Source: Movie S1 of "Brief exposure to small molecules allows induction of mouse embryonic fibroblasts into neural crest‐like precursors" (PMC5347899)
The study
The authors expose cultured mouse embryonic fibroblasts (MEFs, from 12.5-day C57BL/6 embryos) to two cocktails of small molecules in sequence (2 days, then 1 day), move them to differentiation medium, and test whether and how cell identity changes.

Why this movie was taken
It is the control recording for a functional test of the cultures. The sample is labelled control, understood to be MEFs without the small-molecule cocktails, on day 21; the caption does not give its exact culture medium. Cells were loaded with the calcium dye fluo-4/AM (green, brighter when intracellular calcium rises), and the methods say the medium was then replaced with Ringer's solution. Single panel, fluorescence imaged with an EM CCD camera at 2 frames per second for 100 s (200 frames, 0.5 s apart). No clock or scale bar is visible in the frames supplied, and the pixel size is not given. The caption mentions no stimulus during the recording.

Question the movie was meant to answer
What does the fluo-4 signal of individual control cells do over time, when nothing is reported to be added?

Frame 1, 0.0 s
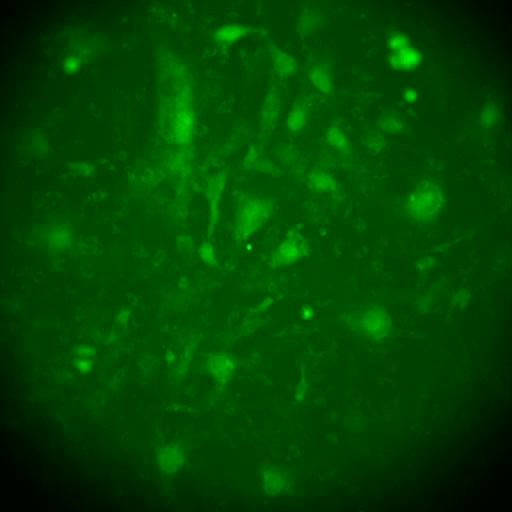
These are mouse embryonic fibroblasts on day 21 of culture, understood not to have received the small-molecule cocktails, and they serve as the baseline for cell calcium behaviour. Esterases inside living cells cleave fluo-4/AM and trap the dye, which brightens as it binds calcium. In resting cells generally, pumps in the plasma membrane and endoplasmic reticulum hold cytosolic calcium near 100 nM, far below the level outside. Channels in either membrane can let it surge within seconds. Fibroblasts are not classically excitable, but in other work they can release stored calcium through IP3 receptors, sometimes in spontaneous oscillations. The recording asks whether these cells do so unprompted, or stay steady.

The population is mixed in shape and dye signal. Some cells are spindle-shaped or triangular with tapering processes, as spread fibroblasts can be, while others are compact or rounded; blurred cells beside sharp ones suggest that the culture is more than one layer deep. The small, very bright round bodies are probably detached or dying cells, or debris, that hold concentrated dye. Because fluo-4 is not ratiometric, a bright cell may simply be thicker or better loaded, so this frame cannot show which cells have raised calcium. Only a change within the same cell over time can.

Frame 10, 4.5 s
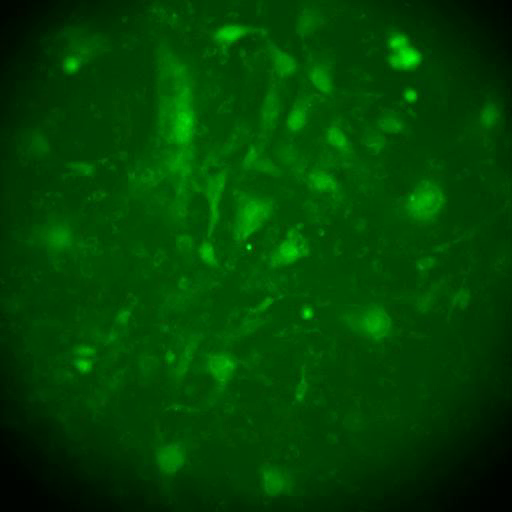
The fibroblasts appear to hold their calcium steady over these 4.5 s: no spindle-shaped, triangular or compact cell brightens or fades beyond frame-to-frame flicker, and no wave passes between neighbours. In living cells such a level is actively maintained, with pumps removing calcium as fast as it leaks in from outside and from the endoplasmic reticulum.

A large, cell-wide transient lasting a second or more should have shown at this sampling rate, so none seems to have occurred in the clearly visible cells. Small or very local releases could still be missed. The interval is also too short to exclude IP3-driven oscillations, which in other fibroblasts often repeat over tens of seconds to minutes. The very bright round bodies are equally constant, which fits dye trapped in dying cells or debris but does not prove it, since healthy resting cells are steady too.

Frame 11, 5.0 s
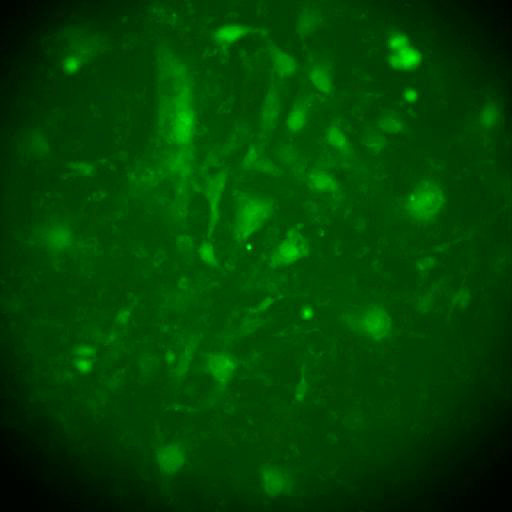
The fibroblasts stay at rest through this half second: the spindle-shaped, triangular and compact cells each keep the fluo-4 level they had at 4.5 s, and the faint differences in texture between cells are no larger than image compression and flicker would give. Calcium entry and removal therefore still appear balanced in the cells that can be followed.

The short step does bear on one kind of signal. In excitable cells, opening of voltage-gated calcium channels raises fluo-4 within tens of milliseconds and the signal decays more slowly, so a sizeable event of that kind would probably show as a jump between two neighbouring frames. No cell jumps here. That says only that none fired visibly in this interval, not that the cells lack such channels. Slower IP3-driven release remains untested over so short a time.

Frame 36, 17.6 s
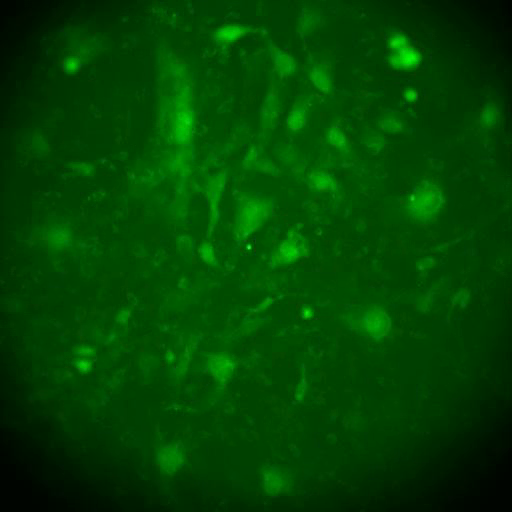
Most fibroblasts keep a nearly steady cytosolic calcium for another 12.6 s: the triangular cell and most compact cells shift by no more than 1 to 3%, and no rise starts in one cell and spreads to the next. Any leak of calcium into the cytosol is therefore probably still matched by pumping. There are two small exceptions: one compact cell across the gap from the triangular cell drifts up by about 3%, and the bulb at the thin end of the spindle-shaped cell fades by about 4 to 5%. Either could be a slight change in calcium or in the cell's thickness or focus.

This longer stretch begins to test slow signalling. In other fibroblasts, an IP3-driven release typically lifts calcium across the cell for several seconds to tens of seconds, so a large one starting here should have been caught; none appears in the cells that can be followed. Cells that oscillate once a minute or less could still be between releases. The typical cell and the space between cells both dim by about 1%, as bleaching or dye loss would produce. That is too little to hide a sizeable rise, but it could mask changes of a percent or so.

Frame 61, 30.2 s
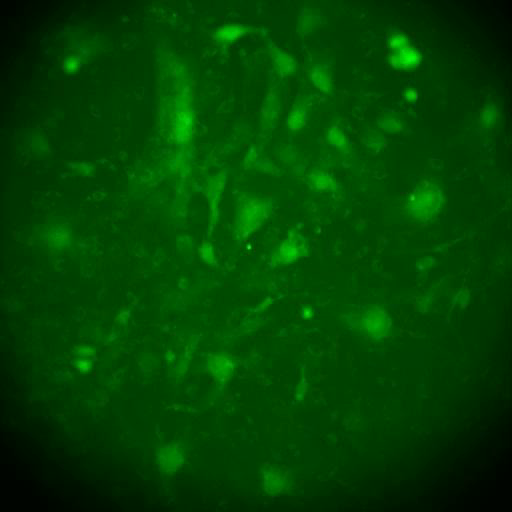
Most fibroblasts remain near resting calcium to 30.2 s, but the population is no longer perfectly uniform. The triangular cell, the shaft of the spindle-shaped cell beside it and the large round cell hold or fade by about 1%, as slow dye loss would give. The compact cell across from the triangular cell rises by a further 3% or so to a low peak near 23 s and settles back over the next few seconds, while two or three other compact cells and the largest of the bright round bodies edge up by about 3%. These changes barely clear the flicker, so a small calcium release is only a guess for the brief one, and nothing passes between neighbours.

The longer record now weakens one possibility. Cells that fire spontaneously every few seconds, as some excitable cells do in other cultures, should have produced repeated transients by now. None of that size appears, so sustained rhythmic activity with large transients is unlikely in the cells that can be followed. Rare or small events and slow oscillations with periods near a minute remain possible. The cells also keep their outlines, so no visible contraction occurs, though slow fibroblast movement would hardly show in 12.6 s.

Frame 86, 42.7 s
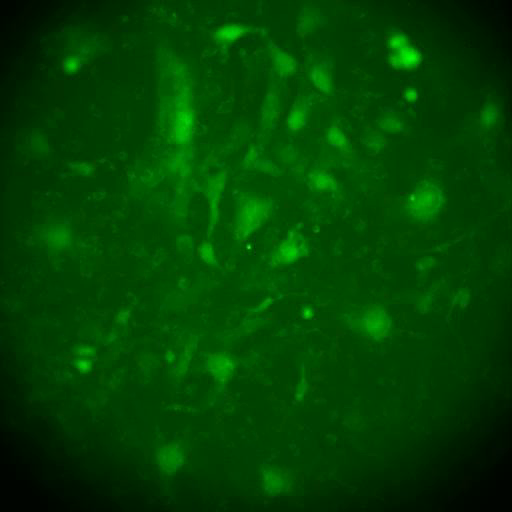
The cells now begin to diverge slowly in fluo-4 through 42.7 s, without any of them firing a large transient. The body of the long, blurred cell brightens by about 2%, a club-shaped compact cell by about 3% and a second, curved spindle-shaped cell by nearly 2%, while the triangular cell, the shaft of its spindle-shaped neighbour and most others stay level or fade by about 1%. A rise in a few cells against a dimming background cannot come from bleaching. It could report a gradual gain of cytosolic calcium in those cells, or a small change of focus, and is still too slight to tell apart here.

The number of cells adds to the argument against large oscillations. If many of these cells oscillated about once a minute and out of step, as fibroblasts in other work can, well over half of those should have started a release by now. None visibly has, so widespread minute-scale oscillation looks less likely, though a few slow cells or small releases could still be missed.

Most cells show no climb in fluo-4, as might be expected if membranes were becoming leaky or pumps failing in Ringer's solution, so calcium entry and removal probably remain balanced in them. Without a stimulus the recording cannot show whether the cells are able to respond.

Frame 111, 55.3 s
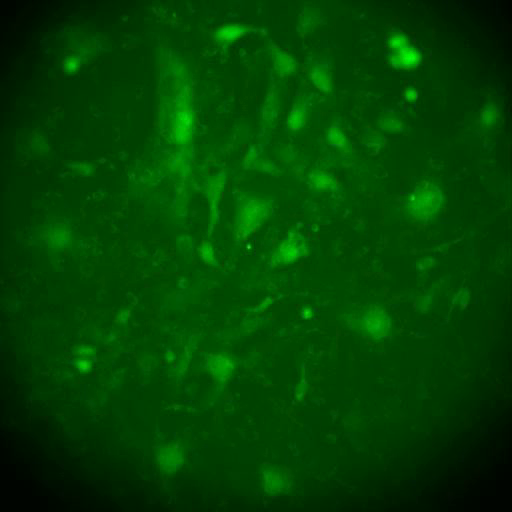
A minority of fibroblasts gain fluo-4 signal slowly through 55.3 s while the rest stay level or dim. The long, blurred cell's body rises by a further 3%, the club-shaped compact cell and the curved spindle-shaped cell by about 2 to 3%, and an isolated compact cell at the edge of the culture in view by about 3%. A small flat cell near the triangular cell, level until about 45 s, has climbed by about 4%. The triangular cell, the shaft of its spindle-shaped neighbour and the large round cell do not share the rise, and it does not move from one neighbour to the next. The cells start at different times, which favours a cell-by-cell calcium change over one common shift of focus, but does not prove it.

With almost a minute now covered, nearly every cell cycling once a minute should have begun a release, so large oscillations at that pace are unlikely in the cells that can be followed. Slower or rarer events remain possible.

The lack of large release may partly reflect the bath. In other work, serum contains lipids such as lysophosphatidic acid that activate G-protein-coupled receptors and phospholipase C, which makes IP3. A simple Ringer's solution would normally lack serum, so these cells probably receive little drive to open their IP3 receptors. That would mean an absent trigger, not necessarily empty stores or missing channels.

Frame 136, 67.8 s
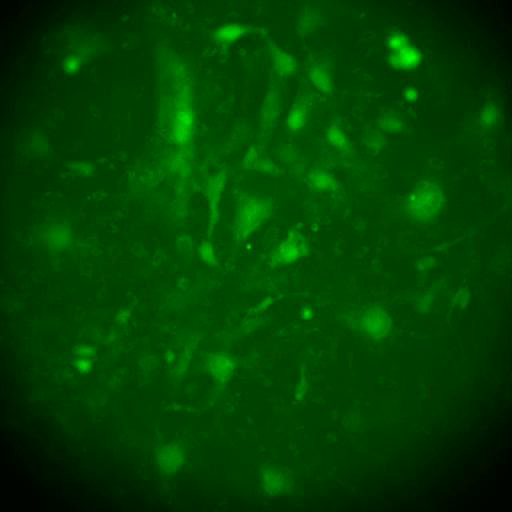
Slow, cell-specific rises are now clear by 67.8 s, although no fibroblast fires a large transient. The small flat cell near the triangular cell gains another 5% and the club-shaped compact cell another 5%, while the long, blurred cell climbs by 2 to 3%. In the cluster of very bright round bodies, one of the smaller bodies starts to brighten at about 54 s and gains 8 to 9%, while the largest has changed much less. That body may be a living, rounded cell whose calcium is rising, or a loose one shifting slightly. The triangular cell, the shaft of the spindle-shaped cell and the large round cell stay level or fade by about 1%.

Dye saturation probably does not explain the absence of large transients. Fluo-4 is quoted as half-saturated at 345 nM calcium in solution, and its effective value inside cells can be higher [PMC5072694], so at a typical resting level near 100 nM it should have ample room to brighten. The brightest round body may be different, since it is close to the top of the display range.

Damaged cells in other cultures can spill nucleotides, and mouse embryonic fibroblasts can mobilise calcium through P2Y receptors when given UTP [PMC4151624]. No wave spreads outward from the round bodies here, so there is no sign of such a response.

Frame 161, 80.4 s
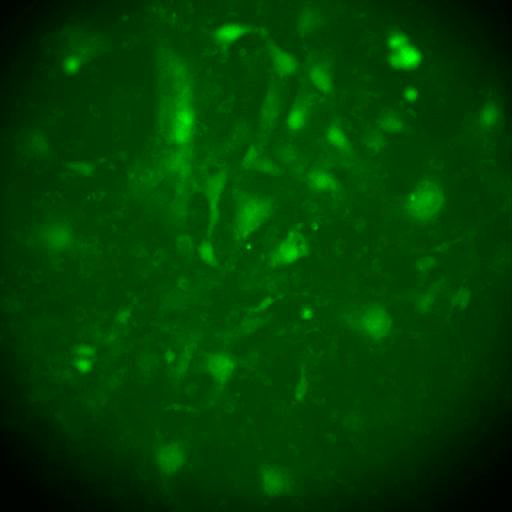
Two of the slow signals turn over by 80.4 s, the nearest thing yet to spontaneous calcium transients in this culture. The small round body in the bright cluster holds its raised level to about 75 s and then falls back by about 8%, close to where it began. The small flat cell near the triangular cell peaks at about 69 s and loses some 4 to 5% over the next ten seconds, without returning to its starting level. Slow release or entry of calcium followed by pumping could do this; so could slight movement or focus change. The largest round body gains about 6% as its smaller neighbour declines, but nothing spreads beyond the cluster.

Elsewhere the long, blurred cell, the curved spindle-shaped cell and several compact cells keep climbing by 2 to 5%, and the granular cell joins them, while the triangular cell, the shaft of its spindle-shaped neighbour and the large round cell stay level. No large, fast transient appears.

The gradual rise bears on the recording conditions. In other cultures, strong excitation light can generate reactive oxygen species that disturb calcium channels and pumps, and fluo-4 loading itself induced calcium spikes in suprachiasmatic neurons [PMC2835761]. A creeping rise in a subset of cells could therefore be a handling effect. Large transients in treated cells recorded in the same way would stand out from this baseline; a slow climb would not.

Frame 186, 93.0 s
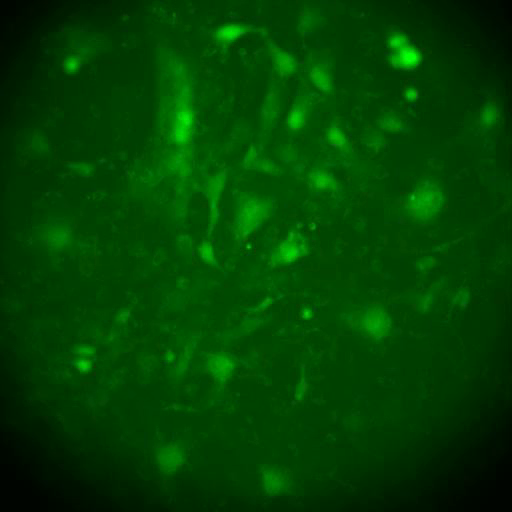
About a dozen cells and bodies now stand clearly above their early fluo-4 level at 93.0 s, and most of them are still climbing. The long, blurred cell and the curved spindle-shaped cell gain about 4% in this stretch, and several compact cells 3 to 5%. The bulb of the spindle-shaped cell near the triangular cell regains nearly 4% of what it lost early on. The triangular cell holds, the large round cell fades slightly, and the small round body that rose and fell stays near its original level. Calcium may thus be edging up in a minority of cells while entry and removal stay balanced in the rest.

Roughly thirty cells followed for 93 s amount to about 45 cell-minutes without a large, fast transient. If such events occur at random, they are probably rarer than one per cell every 15 minutes or so. Rises of a few percent, or shorter than a second or two, could still be missed.

The cell bodies also suggest that membranes are mostly intact, because a ruptured cell would normally lose its trapped dye within seconds to minutes and fade strongly. Only small particles have done so: the speck below the triangular cell and a small round body beyond it fade steadily, by bleaching or dye loss. Intact membranes do not prove that the calcium machinery works. Fluo-4 itself binds calcium, so heavy loading could blunt small releases. Only a stimulus such as ATP, or an ionophore to test the dye, would separate cells that are simply undriven from cells that cannot respond.

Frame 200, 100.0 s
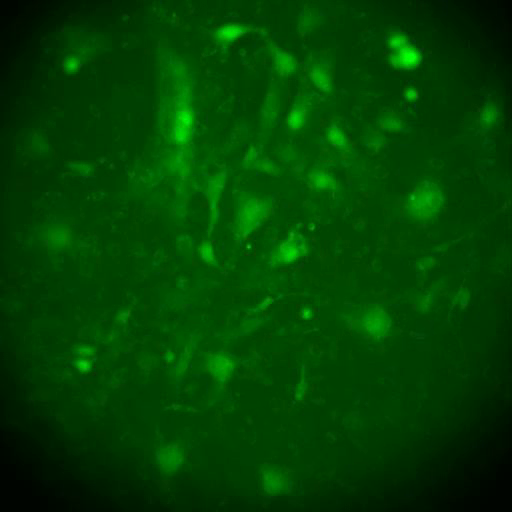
The culture ends without a large, fast calcium transient, but with a slow rise still under way in a minority of cells. From 93.0 to 100.0 s the long, blurred cell, the club-shaped compact cell, a few other compact cells and the granular cell gain another 2 to 3%, while the triangular cell, the shaft of its spindle-shaped neighbour and the cluster of bright round bodies stay level, and no wave crosses between cells. A cell-wide rise of a tenth or more lasting about 2 s should have shown in this stretch.

For large events the movie's question therefore has a clear answer in the cells that can be followed: with nothing reported to be added, none fires in 100 s. The simplest explanation is that little IP3 is made and few calcium channels open. In the slowly brightening cells, calcium entry may slightly outpace pumping, although an effect of focus is not fully excluded.

The lack of large transients alone does not identify a cell type, because excitable cells can also rest quietly without input. Nor does a steady fluo-4 level report membrane voltage directly. Small, local or very brief releases, and cycles much slower than a minute, remain untested, as does the cells' capacity to respond when stimulated.

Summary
Fibroblasts keep cytosolic calcium low by balancing leak from outside and from the endoplasmic reticulum against pumps in both membranes. Fluo-4 trapped inside them would brighten if channels opened faster than the pumps could compensate. From 0.0 to 100.0 s no cell shows a large, fast rise and decay, and no wave passes between cells. They probably lack a trigger, with little IP3 made and few calcium channels open, although empty stores or missing channels would look the same.

The culture is not completely steady, however. Most cells, including the triangular cell, the shaft of its spindle-shaped neighbour and the large round cell, stay level or dim by up to about 7%, as does the background, which fits bleaching or dye loss. Against this, about a dozen cells and bodies brighten slowly from about 20 to 60 s onward. The strongest, among them the body of the long, blurred cell, a club-shaped compact cell and a curved spindle-shaped cell, gain 15 to 20% by the end. One small round body in the bright cluster rises by about a tenth from 54 to 67 s and falls back by about 85 s, and a small flat cell peaks at 69 s and partly declines. Cell outlines and positions barely change, so no contraction is evident.

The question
With nothing reported to be added, most individual control cells keep a nearly constant fluo-4 signal, a minority drift upward over tens of seconds, and none shows a large, cell-wide transient in 100 s. The movie answers this clearly for rises of a tenth or more that last about 2 s: these would have been seen, and none of that speed occurred in the cells that can be followed. It answers only partly for rises of a few percent and for local or very brief events, which flicker could hide. The companion recording of treated cells makes the contrast: there, some cells brighten by about a fifth to more than double and decay over tens of seconds. A slow climb is also widespread in that recording, so the climb does not distinguish the two cultures as the large transients do. The control movie cannot show whether these cells would respond to stimulation, or establish their identity.

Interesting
1. A subset of cells brightens slowly, each from its own starting time, while others dim. This could be a gradual calcium rise, perhaps provoked by light or dye, or a change of focus. The different starting times, and a gain in the light collected over a wide area around the brightest cells, argue against focus as the whole cause, but the bright areas also narrow as they brighten, so it may contribute. The rise is clear, its cause uncertain. A ratiometric dye such as fura-2, with focus lock, dimmer light and calcium-free Ringer's, would test it.

2. One small body in the bright round cluster makes a single slow rise and fall lasting about 30 s, and the largest body in the cluster brightens as it declines. The small body could be a living, rounded cell with a slow calcium transient, or a loose one that shifts. My confidence is low. A viability dye with a ratiometric calcium dye would separate these.

3. A small, ring-like dye-bearing body moves steadily toward the granular cell, by about two-fifths of the large round cell's diameter in 100 s, while a fading speck below the triangular cell stays put. Stage drift is therefore unlikely. It could be a vesicle carried along an unseen process, or floating debris. The movement is clear, its cause uncertain. Membrane and lysosome dyes, with and without nocodazole, would help.

4. The granular cell carries bright knobs at its edge, and the large round cell holds bright spots. These could be apoptotic blebs, or dye trapped in lysosomes or other organelles. The structures are visible, but either reading is a guess. Annexin V, a caspase reporter and LysoTracker would distinguish them.

